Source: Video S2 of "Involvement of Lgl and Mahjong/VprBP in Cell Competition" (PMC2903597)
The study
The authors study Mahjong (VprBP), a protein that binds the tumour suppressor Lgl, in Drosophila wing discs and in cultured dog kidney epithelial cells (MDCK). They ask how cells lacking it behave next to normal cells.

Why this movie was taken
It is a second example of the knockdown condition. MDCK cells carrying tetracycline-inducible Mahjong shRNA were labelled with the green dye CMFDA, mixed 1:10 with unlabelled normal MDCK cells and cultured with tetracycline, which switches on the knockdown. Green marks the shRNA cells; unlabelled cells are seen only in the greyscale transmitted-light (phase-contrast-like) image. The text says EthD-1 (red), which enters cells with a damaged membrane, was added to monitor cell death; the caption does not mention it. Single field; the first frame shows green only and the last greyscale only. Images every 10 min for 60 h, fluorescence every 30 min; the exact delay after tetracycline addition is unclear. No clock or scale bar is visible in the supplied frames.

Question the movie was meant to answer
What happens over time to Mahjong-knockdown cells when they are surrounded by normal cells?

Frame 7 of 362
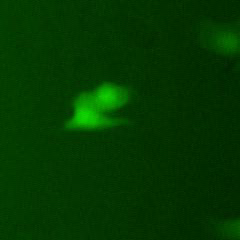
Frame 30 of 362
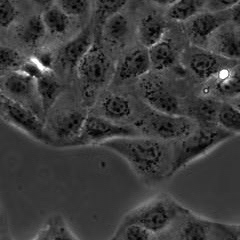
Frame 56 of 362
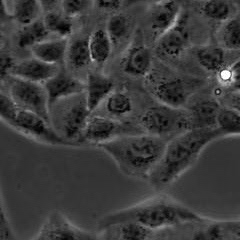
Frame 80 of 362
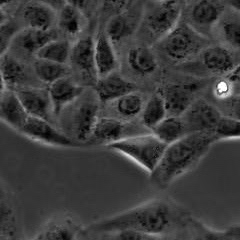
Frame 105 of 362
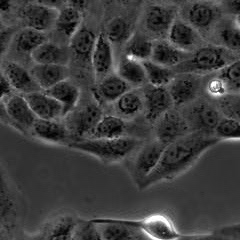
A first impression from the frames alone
Organelles tighten into a ring around the doomed cell's nucleus many hours before it collapses. Seen: the dark granules of the upper knockdown cell are loosely scattered at frames 2-5. They form an open ring by about frames 9-17 and a tight, sharply rimmed ring by about frames 41-58. The ring becomes lopsided, with a brighter interior, by frames 105-123. The surrounding cytoplasm stays pale and nearly granule-free. Many unlabelled neighbours keep scattered granules. Collapse follows between frames 126 and 128. Known: perinuclear clustering of mitochondria or lysosomes accompanies several stress states. Inference: the cell may enter a slow stressed state well before the abrupt death, so the flat phase would not be a healthy one. The lower knockdown cell keeps its granules more spread and lives much longer, which fits but is only one comparison. Some ringing could simply be normal organisation in a flat, crowded cell.

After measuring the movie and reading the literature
One dying cell's granule ring, not general
One knockdown cell draws its dark granules into an unusually tight ring around its nucleus hours before it dies, but the four other dying knockdown cells that we followed did not, so the ring is not shown to be a sign of coming death.

The tests that would settle this, organelle dyes, a stress reporter and survivors matched for spread area, cannot be run on these movies. What can be tested goes mostly against the ring as a death sign.

The upper Mahjong-knockdown cell does carry a collar of dark granules that tightens before it collapses at frame 128. The fitted radius shrinks from 9.4 to 7.5 pixels and ring contrast rises from 1.91 to about 2.4. The cell is exceptional: over frames 44-126 it ranks first of 50 automatic tracks, median 2.53. That finding went against my first view that the ring was simply commonplace. Some contrast change follows focus, but the radius change largely does not.

The stated beginning is wrong. Frame 2 is blurred, and at frame 3 the cell already has the strongest ring in the field. A loose ring became tighter.

The link with death fails to repeat. Of five dying labelled cells followed in two movies, one rings tightly. In the last 40 frames before death it scores 2.42; the other four score 1.74, 1.12, 1.31 and 1.30. Two cells in Video S1 still have dispersed granules just before they round up, and the second cell in this movie has granules strewn across its body shortly before dying. One unlabelled neighbour keeps a looser ring and is still alive at about frame 150, but its ring does not tighten, and its later fate is uncertain. The no-tetracycline movie is not a clean control: one of three labelled cells scores 2.14, yet bright borders push random positions there to 2.10.

Seen, then, is one cell with an unusual, tightening ring that later dies. Untested are the organelle, the cause and any role in death. My leading explanation is natural variation in a flat cell, at about 60%. A stress state in a subset of losers, or an effect of Mahjong loss itself, remains possible. The paper reports slight flattening of knockdown cells (Fig. S3B), but I did not measure cell height.

The passages and MDCK figures opened, Fig. 3, S3, S4, S5 and S8, report death and extrusion, not organelle layout. The nearest opened paper, PMC2778554, shows mitochondrial clustering before apoptosis in myoblasts forced to express hDMPK A. All that is new here is a single unexplained cell.

By-product, inferred: matching Fig. 3A to Video S1 gives about 5 minutes per frame rather than 10.

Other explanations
1) Pre-death stress state with organelle clustering, in some losers only (about 17%). For: ring tightens before death in 1 cell that is an outlier in its field; perinuclear mitochondrial clustering precedes apoptosis elsewhere (PMC2778554). Against: 4 of 5 dying cells lack it; no marker for organelle or stress.
2) Mahjong-loss effect independent of competition (about 15%). For: paper's flattening; Fig. S5 knockdown-only cells flat with prominent nuclei. Against: the tight ring appears in 1 of 6 knockdown cells tracked in S1 and S2.
3) Focus or scoring effect as the whole cause (about 3%). For: score-focus rho 0.40; frame 2 blur. Against: shrinking radius, step during worse focus.
4) Squeezing by neighbours (about 5%). Area rises to 1095 px then falls to 945; could contribute only to the late lopsided phase.

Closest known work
Nearest opened: PMC2778554 (keyword passages). Same: perinuclear mitochondrial clustering in cells that go on to apoptosis. Differs: forced expression of hDMPK A in myoblasts, organelle identified. What is left as new: only one competing MDCK cell showing an unidentified granule ring before death.
PMC2903597 (opened, source): knockdown cells flatten and die beside normal cells; no organelle layout found.
PMC4848481 (opened): scribble-knockdown MDCK losers flatten and die on compaction; no perinuclear ring in passages read.
PMC13382627 (opened): Rpl24-knockdown MDCK losers are larger with diffuse aggregates, even alone; not perinuclear.
PMC12162348 (abstract only): galectin-8 moves mitochondria to the perinuclear region in MDCK cells with proliferation, so such relocation need not mean death.

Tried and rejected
Decisive tests that could not be run: organelle dyes, stress reporter, and a comparison with survivors matched for spread area.
Rejected: ring arising from scattered granules (already ringed at frame 3); early tightening by cell shrinkage. The per-frame ranking in a check is not used as evidence that other cells match: its peaks include non-nuclei, and it missed the upper cell's centre at several frames from 50 to 82. The tracked test replaced it and went against my first view that the cell was ordinary.
Results against my reading: rank 1 of 50. Results weakening the metric: in S3, nulls reach 2.10 at the 95th percentile, vs 1.82 main and 1.64 S1, so S3 cell c (2.14) and b (1.85) cannot be called rings or non-rings by score; crops show no obvious tight ring but the cells are crowded. S1 cell B peaked at 2.05 (frames 69-90), long before its death at 312. The lower S2 cell's relative spread also fell (0.98 to 0.81) and its score peaked at 1.98 (102-123). Tracks in a check are interpolated from sparse positions with a 7 px search, so a brief ring could be missed. S3 was not measured after about frame 115. S1 cell D is partly out of field.

